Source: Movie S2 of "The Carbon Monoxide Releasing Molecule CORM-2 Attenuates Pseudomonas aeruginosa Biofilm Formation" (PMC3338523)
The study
The authors test what CORM-2, a ruthenium compound that releases carbon monoxide, does to P. aeruginosa growing in liquid, on plastic or glass, and on human airway epithelial cells.

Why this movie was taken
It is the CORM-2-treated half of a pair; Movie S1 is the vehicle (DMSO) control. Human bronchial epithelial cells (line 16HBE14o-) were grown for 5–7 days in a coated glass-bottom dish, then inoculated with P. aeruginosa PAO1 carrying a GFP plasmid (1:3 ratio). After 40 min, unattached bacteria were rinsed off, and fresh M9 medium with glucose and 50 µM CORM-2 was added. Grey is differential interference contrast, used to follow the epithelium; green is GFP in the bacteria. Single panel, 20× objective, one image every 10 min. The printed clock (read as hours:minutes) runs from 00:00 to 07:00, although the text says 6 h. No scale bar is visible in the frames supplied.

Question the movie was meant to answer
With CORM-2 present, what happens over time to the bacteria on the epithelial cells, and to the epithelial layer itself?

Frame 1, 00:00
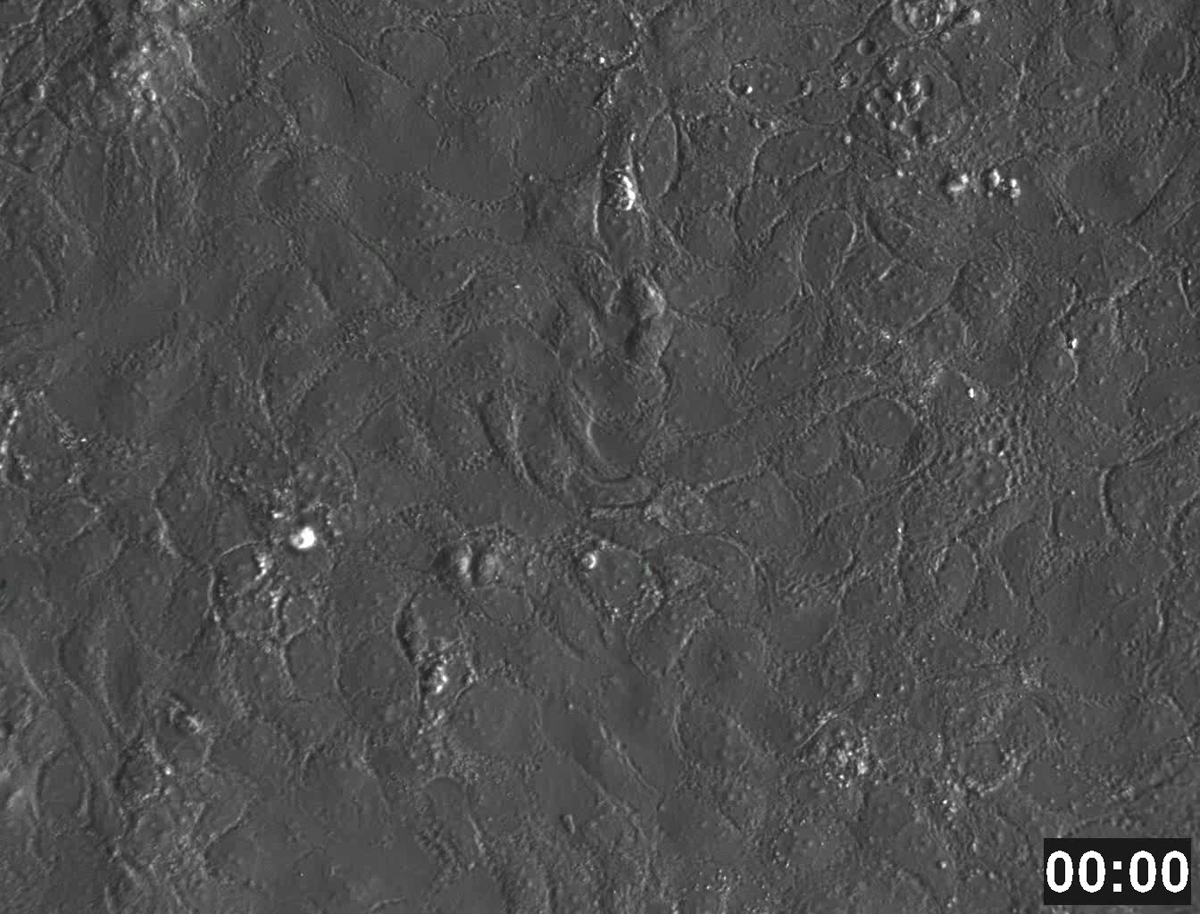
Human bronchial epithelial cells of the 16HBE14o- line here form a closed sheet, the kind of barrier that in the airway is sealed by tight junctions and keeps microbes off the tissue beneath. The layer is confluent and mostly healthy at the start: flat, polygonal to elongated cells meet along continuous borders, many show a smooth oval nucleus ringed by granular, organelle-rich cytoplasm, and no gaps open between them. A few cells are rounded, strongly refractile or full of vesicles, probably dying cells or debris of the sort an old, crowded culture sheds, so later damage must be judged against this background.

The second partner, P. aeruginosa PAO1, is barely represented. No distinct GFP signal stands out, so the bacteria left after rinsing are probably sparse single cells, too small or dim to see at this magnification; the fine grains on the sheet cannot be assigned to them.

From other work, PAO1 attaches by pili and flagella, multiplies into microcolonies and injures epithelium with injected and secreted toxins. Glucose in the M9 can feed that growth. CORM-2 may oppose it, since CO binds the haem of respiratory oxidases and ruthenium can react with proteins. The test is whether bacteria expand, and whether the sheet survives both infection and drug.

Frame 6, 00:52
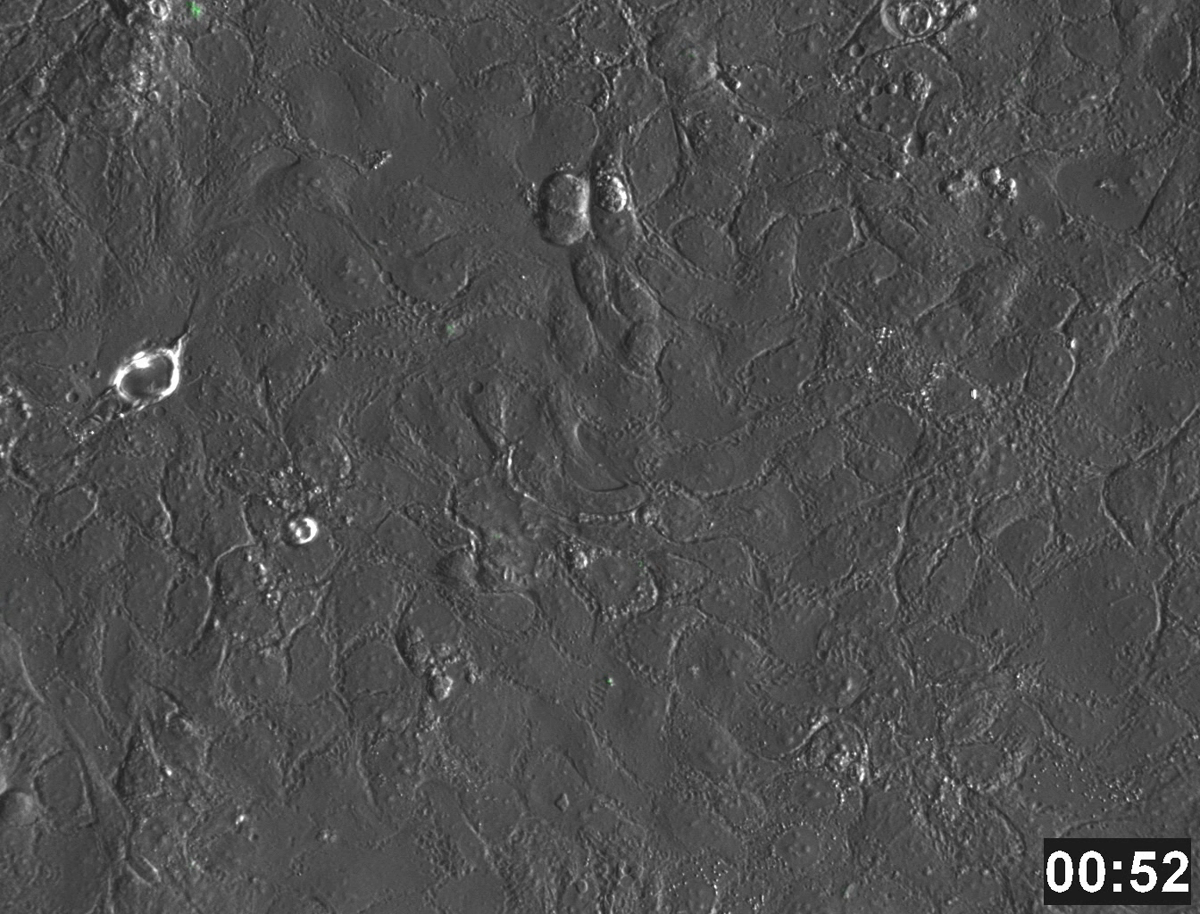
Individual epithelial cells are changing shape while the sheet around them holds. On the left, one cell pulls in within about 20 minutes: rough and elongated at 00:12–00:22, by 00:32 it is round with a very refractile rim and a tapering tail still tethering it, and by 00:52 it is slightly smaller. Contracting actomyosin probably drives this, either in a dying cell being squeezed out or in mitotic rounding; the shrinkage and tail lean toward death. A second cell, in the upper centre, rises more slowly into a smooth oval with a faint waist at 00:52, which suggests division. Neighbours stay joined around both, so the barrier shows no open gap.

PAO1 is now just detectable: one GFP spot at the top edge persists from about 00:22, and a few fainter specks lie elsewhere. None sits visibly on the rounded cells, so these changes cannot be pinned on bacteria. Lack of spread is not yet evidence that CORM-2 works, because lag after rinsing would look the same.

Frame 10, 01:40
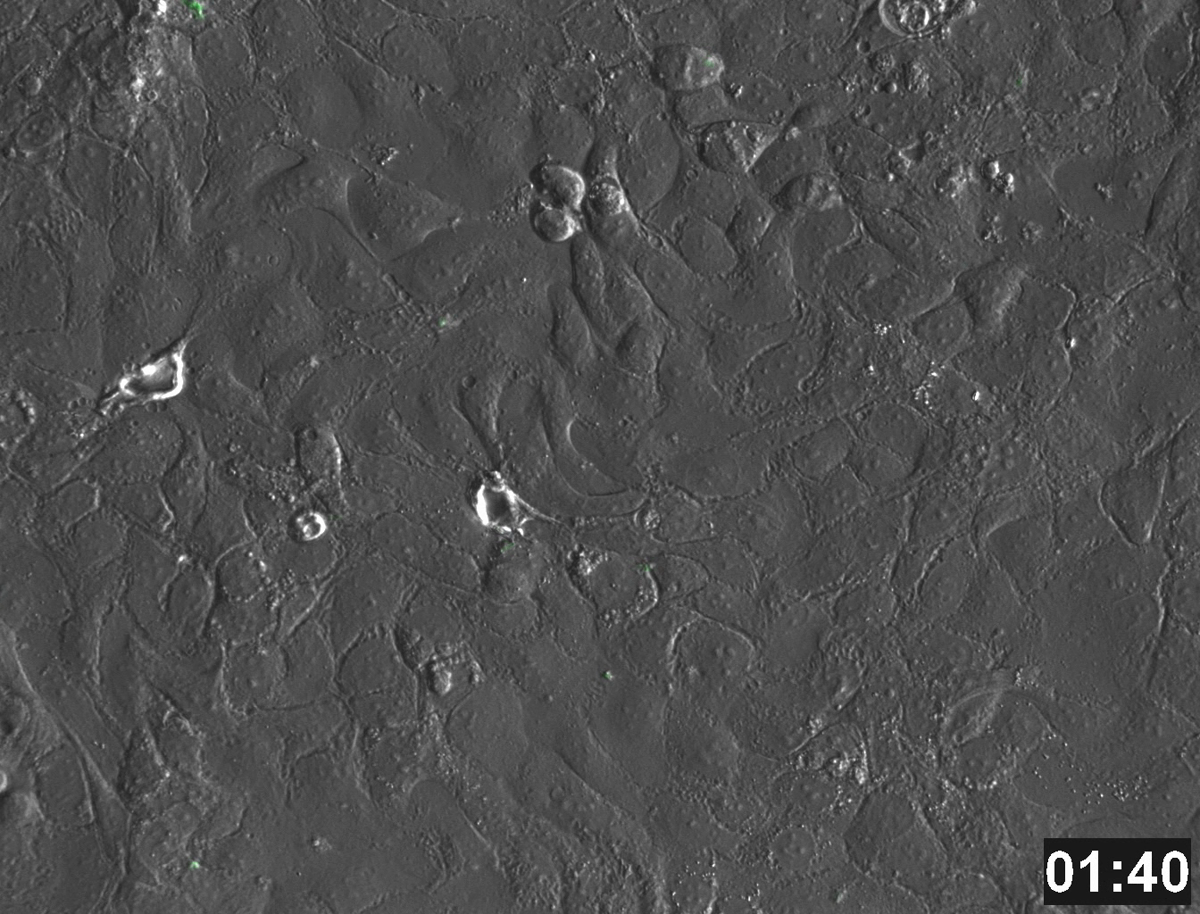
Epithelial cells are turning over one at a time, some dying and at least one apparently dividing, while their neighbours keep the layer closed. The tethered cell on the left collapses from oval to a small angular remnant by 01:10, then barely changes, which favours death over mitosis. A second cell, near the centre, contracts abruptly between 00:52 and 01:10 and shrinks further by 01:40, still held by thin strands. Surrounding cells appear to fill the vacated area, as in extrusion from other epithelia. Several cells at upper right also rise and sharpen, one with a GFP speck on it.

The upper-centre oval narrows at its waist at 01:30 and is cut into two similar-sized, blebbing lobes by 01:40. A rounding phase of under an hour followed by a quick cleft is what mitosis and cytokinesis would produce, so division is now the better reading, although blebbing death is not excluded.

PAO1 remains in small, scattered GFP foci, with slightly more detectable but no large microcolony. One faint speck beside the central dying cell has been there since about 00:22, before that cell contracted, and lies mainly on its rounded, granular neighbour, which does not collapse. Bacteria were therefore present early enough to contribute, but nearness alone does not show that they caused the death. CORM-2 toxicity and culture ageing remain alternatives.

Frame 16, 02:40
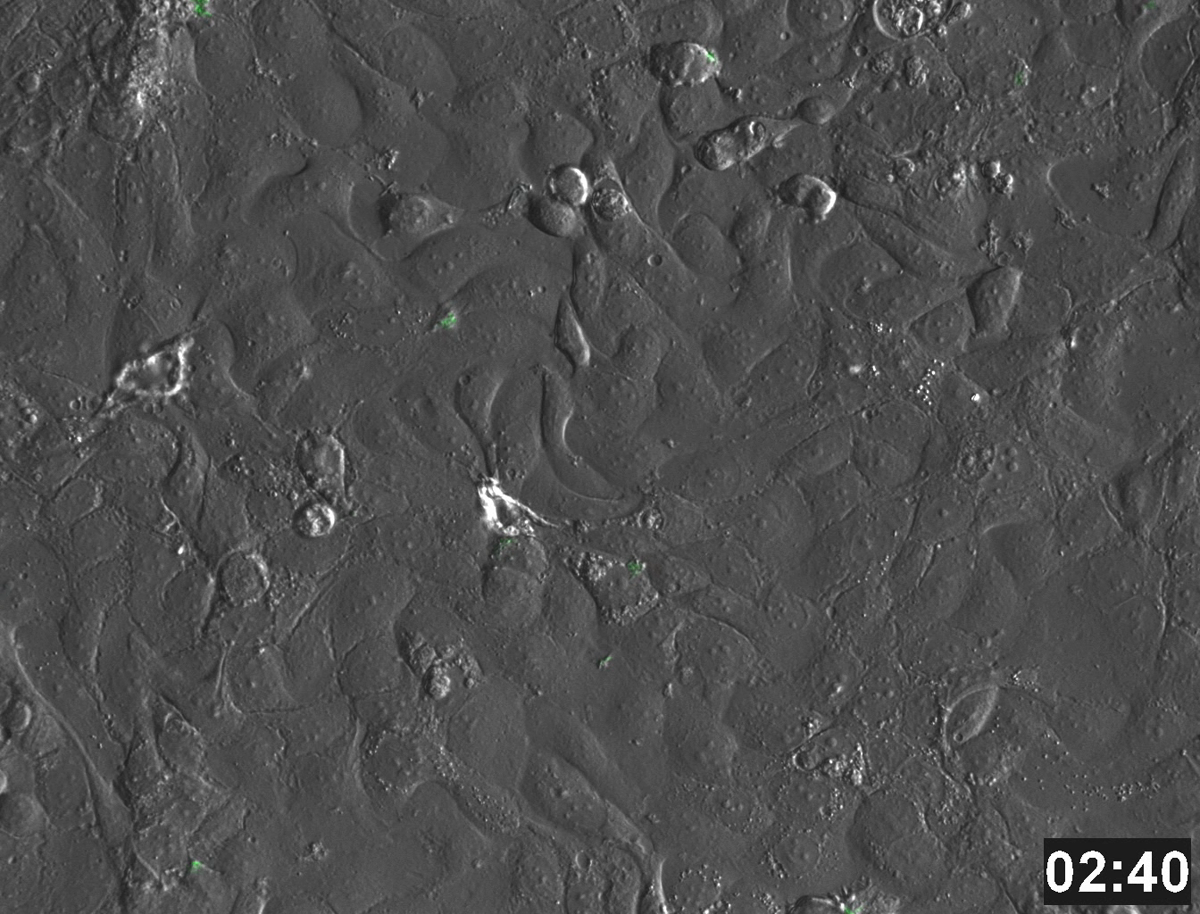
PAO1 is probably multiplying where it has stuck, so CORM-2 has not stopped growth. The clearest case is a focus near a cell border left of centre: its GFP rises from a speck at 01:40 to a compact cluster by 02:40 without moving, as expected of an attached, dividing microcolony. Most other established foci roughly double or triple in signal over the same hour, while the top-edge cluster changes little. Recruitment of swimming cells or sharper focus could add to it, and all stay small and separate.

The epithelium is both dividing and losing cells. The lower of the two upper-centre bodies flattens and lengthens from about 02:20 while the upper stays round and refractile, so one daughter is respreading, which supports division. At upper right, a cell that rounded by 02:10 is indented across its middle by 02:40, probably entering cytokinesis, and a neighbour elongates.

At the lower edge, a cell carrying a GFP speck contracts between 02:20 and 02:40 and draws the adjoining layer into radial folds, direct evidence that cells are still mechanically joined and that contraction pulls on the sheet. Bacteria sit on this contracting cell, yet the cells around the left-of-centre cluster stay flat and other contracting cells carry no visible GFP. Contact with bacteria therefore does not reliably predict injury; diffusible toxins, CORM-2 and culture stress remain possible. No open gap is visible.

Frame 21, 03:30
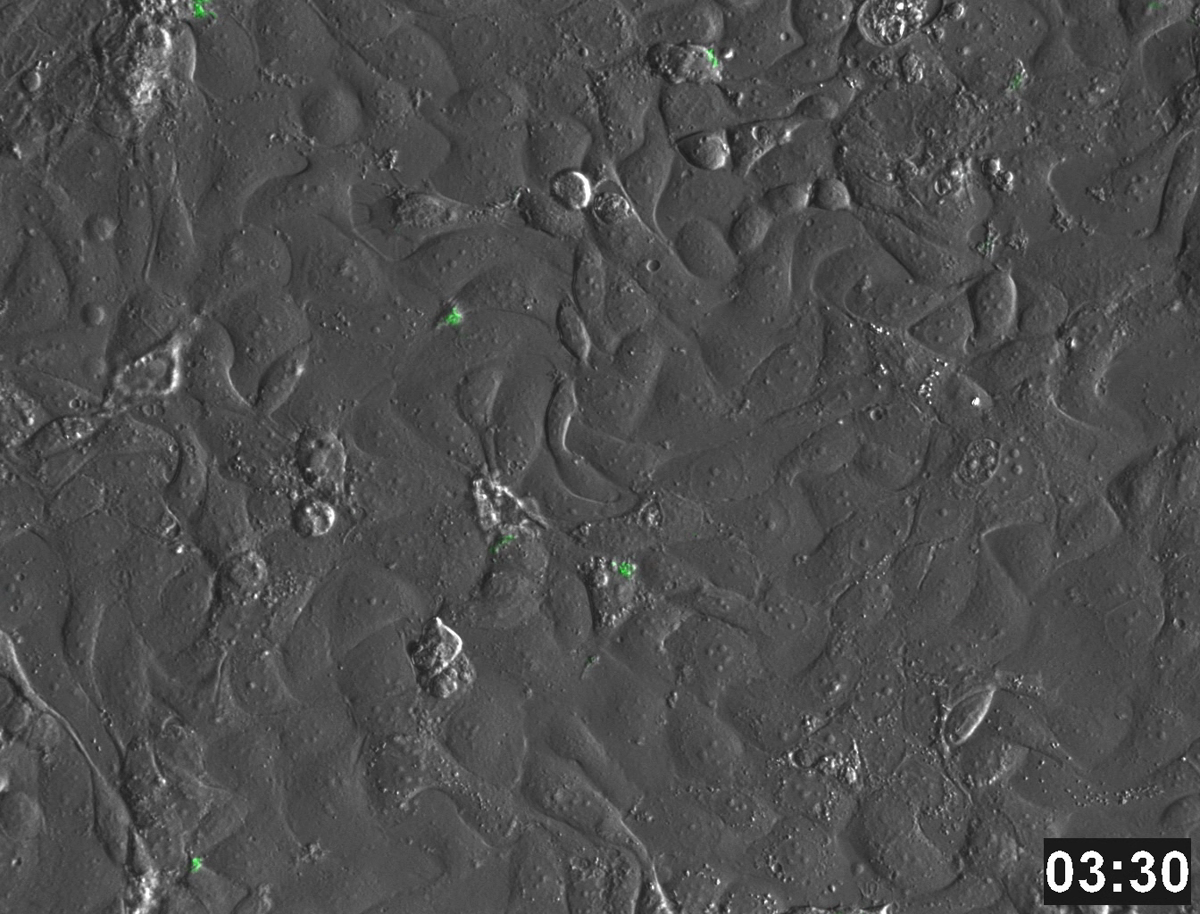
PAO1 is multiplying in place at most of its attachment sites, without visible spread. Between 02:40 and 03:30 GFP about doubles in the cluster left of centre, at the top edge and in several smaller foci, and rises more than threefold in the focus on the granular cell below centre, which becomes a compact cluster by 03:20. Brightness also depends on focus and GFP per cell, but such a broad rise fits growth. That host cell narrows from about 03:00 as its cluster grows, a suggestive pairing of bacteria and injury, though the cell was already granular. Any restraint by CORM-2 is partial: in the vehicle movie, GFP covers a similar fraction of the field at 01:40 but about five times more by 03:30.

The rounded upper-right cell completes what looks like mitosis, appearing as two smooth, similar bodies at 02:50 that flatten by 03:30. Its neighbour separates into a smooth round body and a vacuolated remainder at the same time, either an unequal division or early fragmentation. Some epithelial cells therefore still divide in the drug.

Loss continues elsewhere: a clumped, GFP-free cell below centre rises and tightens to a refractile peak by 03:10, and the central dead cell fades into granular remains, probably breaking down. The sheet stays closed.

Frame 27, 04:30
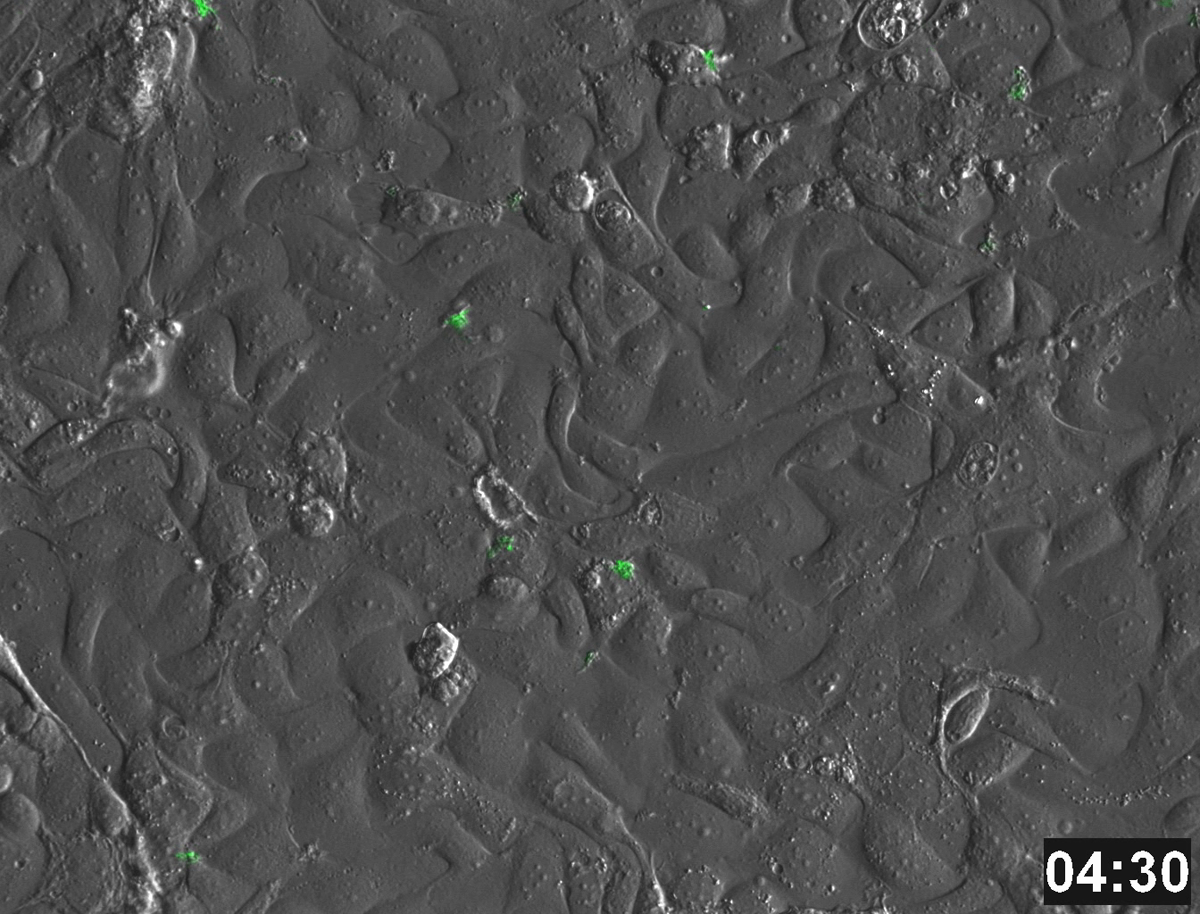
Several epithelial cells now cross from a smooth, rounded state into breakdown, including the products of recent division. In the upper right, one refractile round body turns rough and clumped at about 04:00; of the daughter pair beside it, one becomes granular at about 04:00 and the other by 04:20. At upper centre, the daughter that stayed round loses its smooth rim by 04:30, while its flattened sister roughens. Cells leaving mitosis may be especially vulnerable, or this patch may be locally stressed. On the left, the angular dying cell swells from about 04:00 and puts out small blebs by 04:30, probably as cortical actin detaches from the membrane. The central dead cell empties to a hollow outline. Flat cells still border these remains, with no open gap.

PAO1 keeps growing at its existing sites. GFP in the two main central clusters, left of centre and below centre, rises by about 70% in the hour, the upper-right clusters also enlarge, and a new focus becomes clear beside the granular cell left of the upper-centre daughters from about 04:00. Several foci sit on damaged cells, perhaps because these expose binding sites, but the blebbing cell shows no GFP. Growth is therefore real but local: microcolonies thicken without merging or spreading across the sheet.

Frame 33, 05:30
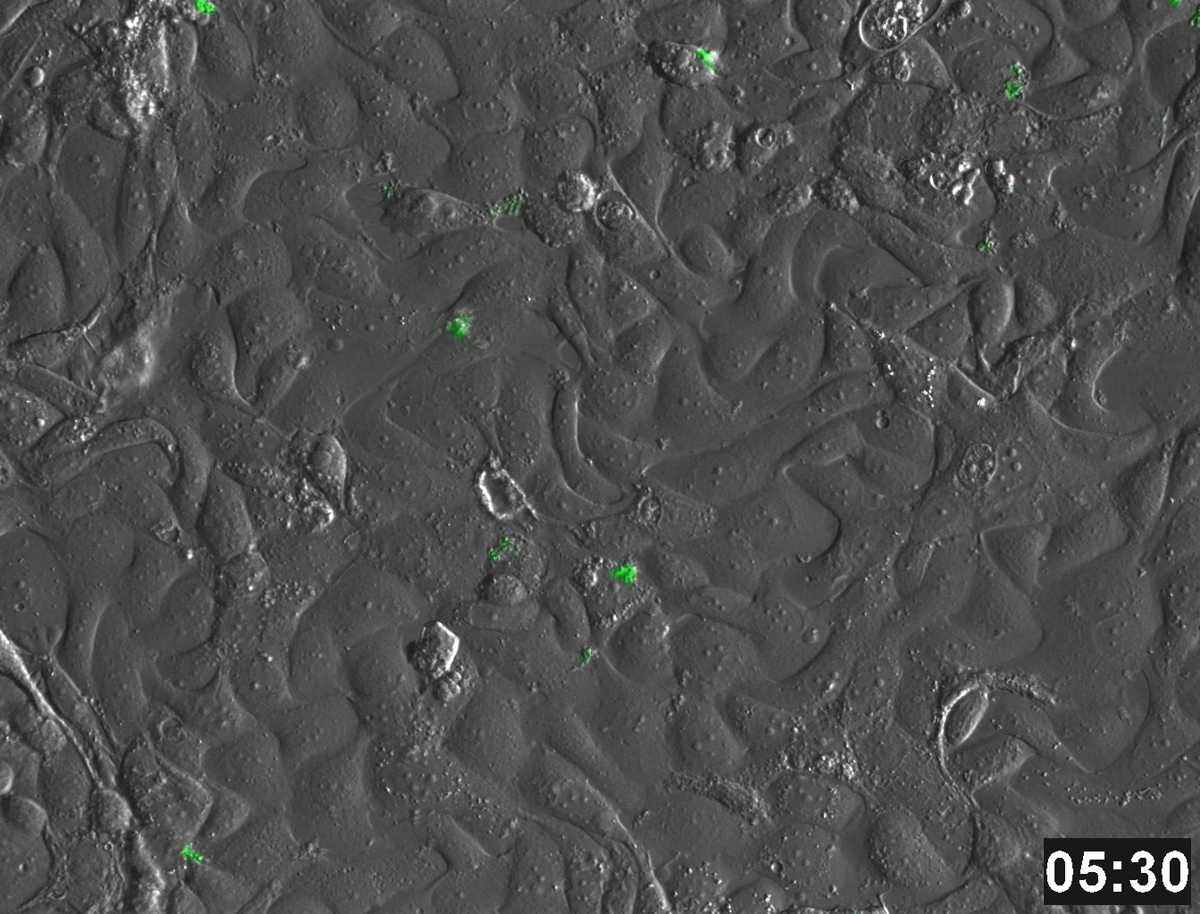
Epithelial cells are now breaking apart at several sites while the sheet stays closed around them. Right of centre, a flat cell with no visible GFP starts to bleb at 04:30, bears rows of refractile blebs by 04:40, and shrinks by 05:30 to a rough, sharply bounded remnant between intact neighbours. On the left, the blebbing cell loses its blebs and sharp rim by about 05:10 and persists as a soft, hazy body, consistent with membrane failure or with extrusion above the focal plane. Fine creases radiate across the layer beside it by 05:20, suggesting that neighbours are under tension, perhaps from contraction around the dying cell. Nearby, a rounded cell collapses abruptly into granules between 04:30 and 04:40, and the cell touching it then sharpens into a smooth teardrop. At upper right, damaged cells end as a clump of refractile vesicles, as in apoptotic fragmentation.

PAO1 grows more slowly in its larger clusters, with GFP up about 30% left of centre and 60% below centre in the hour, while the younger focus beside the granular upper-centre cell more than doubles and extends as short elements. The collapsing cells on the left and right carry no visible GFP, so attached microcolonies do not account for all the loss; diffusible toxins, CORM-2 and culture stress remain possible.

